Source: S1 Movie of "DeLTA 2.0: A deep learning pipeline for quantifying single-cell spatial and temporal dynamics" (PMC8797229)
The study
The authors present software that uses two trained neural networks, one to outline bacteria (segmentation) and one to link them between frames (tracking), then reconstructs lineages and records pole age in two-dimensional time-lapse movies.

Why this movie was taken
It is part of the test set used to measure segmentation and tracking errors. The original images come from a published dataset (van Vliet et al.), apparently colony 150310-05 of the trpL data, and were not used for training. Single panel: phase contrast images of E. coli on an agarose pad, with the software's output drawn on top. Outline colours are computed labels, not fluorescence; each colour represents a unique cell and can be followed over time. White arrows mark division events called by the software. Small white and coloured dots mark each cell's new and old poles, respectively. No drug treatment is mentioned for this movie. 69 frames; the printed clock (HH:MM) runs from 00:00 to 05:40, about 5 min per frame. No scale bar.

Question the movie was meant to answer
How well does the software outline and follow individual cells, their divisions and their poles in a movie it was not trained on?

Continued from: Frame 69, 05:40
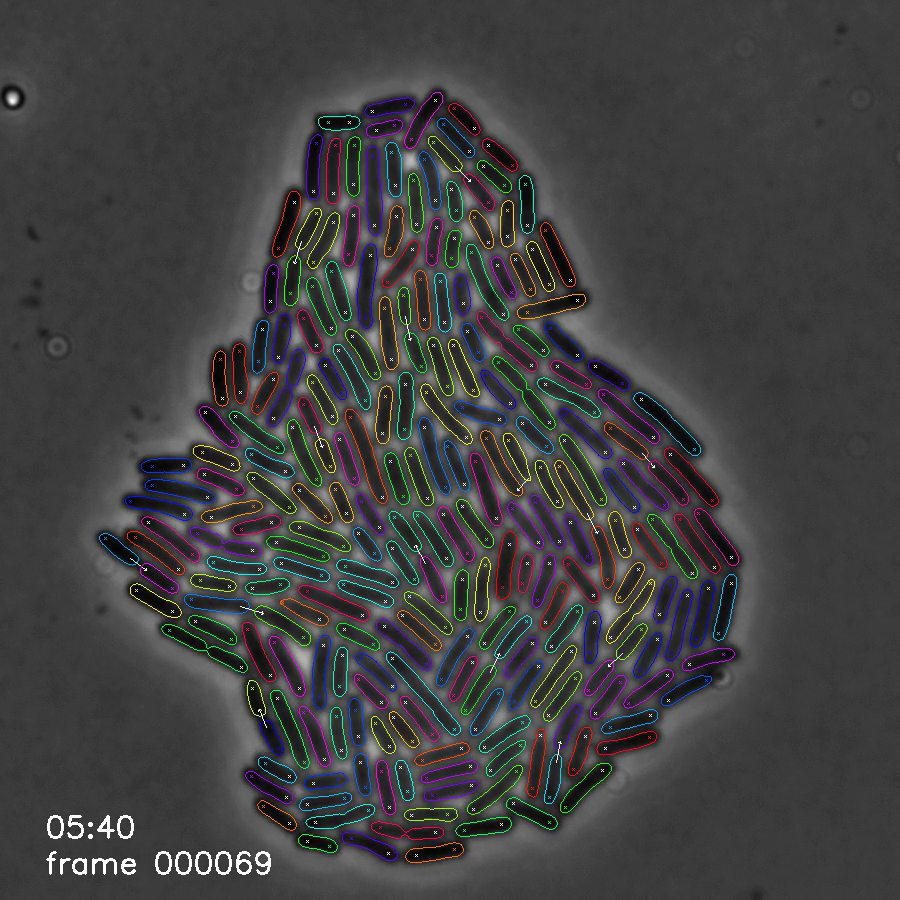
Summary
A lone *E. coli* rod became a colony of about 226 cells in 5 h 40 min. In this species cells lengthen by side-wall synthesis and divide by an FtsZ-guided mid-cell septum; phase contrast shows only the resulting lengthening and pinching. The founder grew slowly at first, divided by 00:50, and its daughters divided again by 01:10–01:15, after only 20–25 minutes. Total cell length then doubled in about 40 minutes until 02:00, about 46 minutes through the middle of the movie and about 52 over the last 50 minutes. The colony had 15 cells at 02:45, 28 at 03:15, 62 at 04:10 and 134 at 05:00. Divisions came in waves, with lulls near 04:10 and 05:05 while the footprint kept expanding, so division timing varied more than growth. Interior cells kept dividing and lengthened at least as fast as rim cells, so the mild late slowing does not look like starvation of the colony's centre. Elongation also shaped the colony: sisters slid or folded at fresh junctions, probably by compressive buckling, producing side-by-side files, chevrons and small gaps, while rim cells pivoted outward.

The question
The movie answers this partly. The software follows nearly every visible cell and division through drift, rotation and crowding, and I found no error before 04:20. Pole marks I could follow matched the latest septa until then. Division calls often come about 5–10 minutes after a visible pinch, and cells whose halves are already offset may be split late. The clear failures are of two kinds. Neighbours are wrongly joined under one outline, at 04:20, 05:30 and 05:35, and each later separation is called a division. Identities also jump between adjacent cells, at 05:35 and 05:40, again with a false division. That makes at least five false calls among roughly 230, four of them in the last 10 minutes, when the colony is most crowded. Each corrupts later lineage and pole age, and one visibly reverses a cell's pole marks. Without hand-corrected tracks the frames give no full error rate.

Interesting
1. The founder's daughters divided early, at shorter lengths than the founder had reached. Reductive division of an overlong cell recovering from lag is likely, but this is one lineage (moderate confidence). Many founders imaged with labelled nucleoids and FtsZ would show whether extra chromosomes were already present.

2. Adjacent cells often septated within the same 5 minutes even after colony-wide synchrony faded. They could share birth time and inherited size, or a local environment (moderate confidence that the clustering is real, low on cause). Corrected lineages could compare interdivision times of sisters, cousins and equally close non-relatives, with shuffled controls.

3. Fresh junctions folded repeatedly, while neighbouring files stayed straight and some gaps persisted. Weak septal links may buckle under growth pressure unless neighbours brace them (high confidence in folding, moderate in mechanism). In other E. coli microcolonies, stronger adhesion at old poles makes sisters elongate toward each other and buckle [PMC5856753]; this movie cannot separate that from plain pad friction. Varying agarose stiffness or adhesion, and comparing fold angles with a mechanical growth model, would test this.

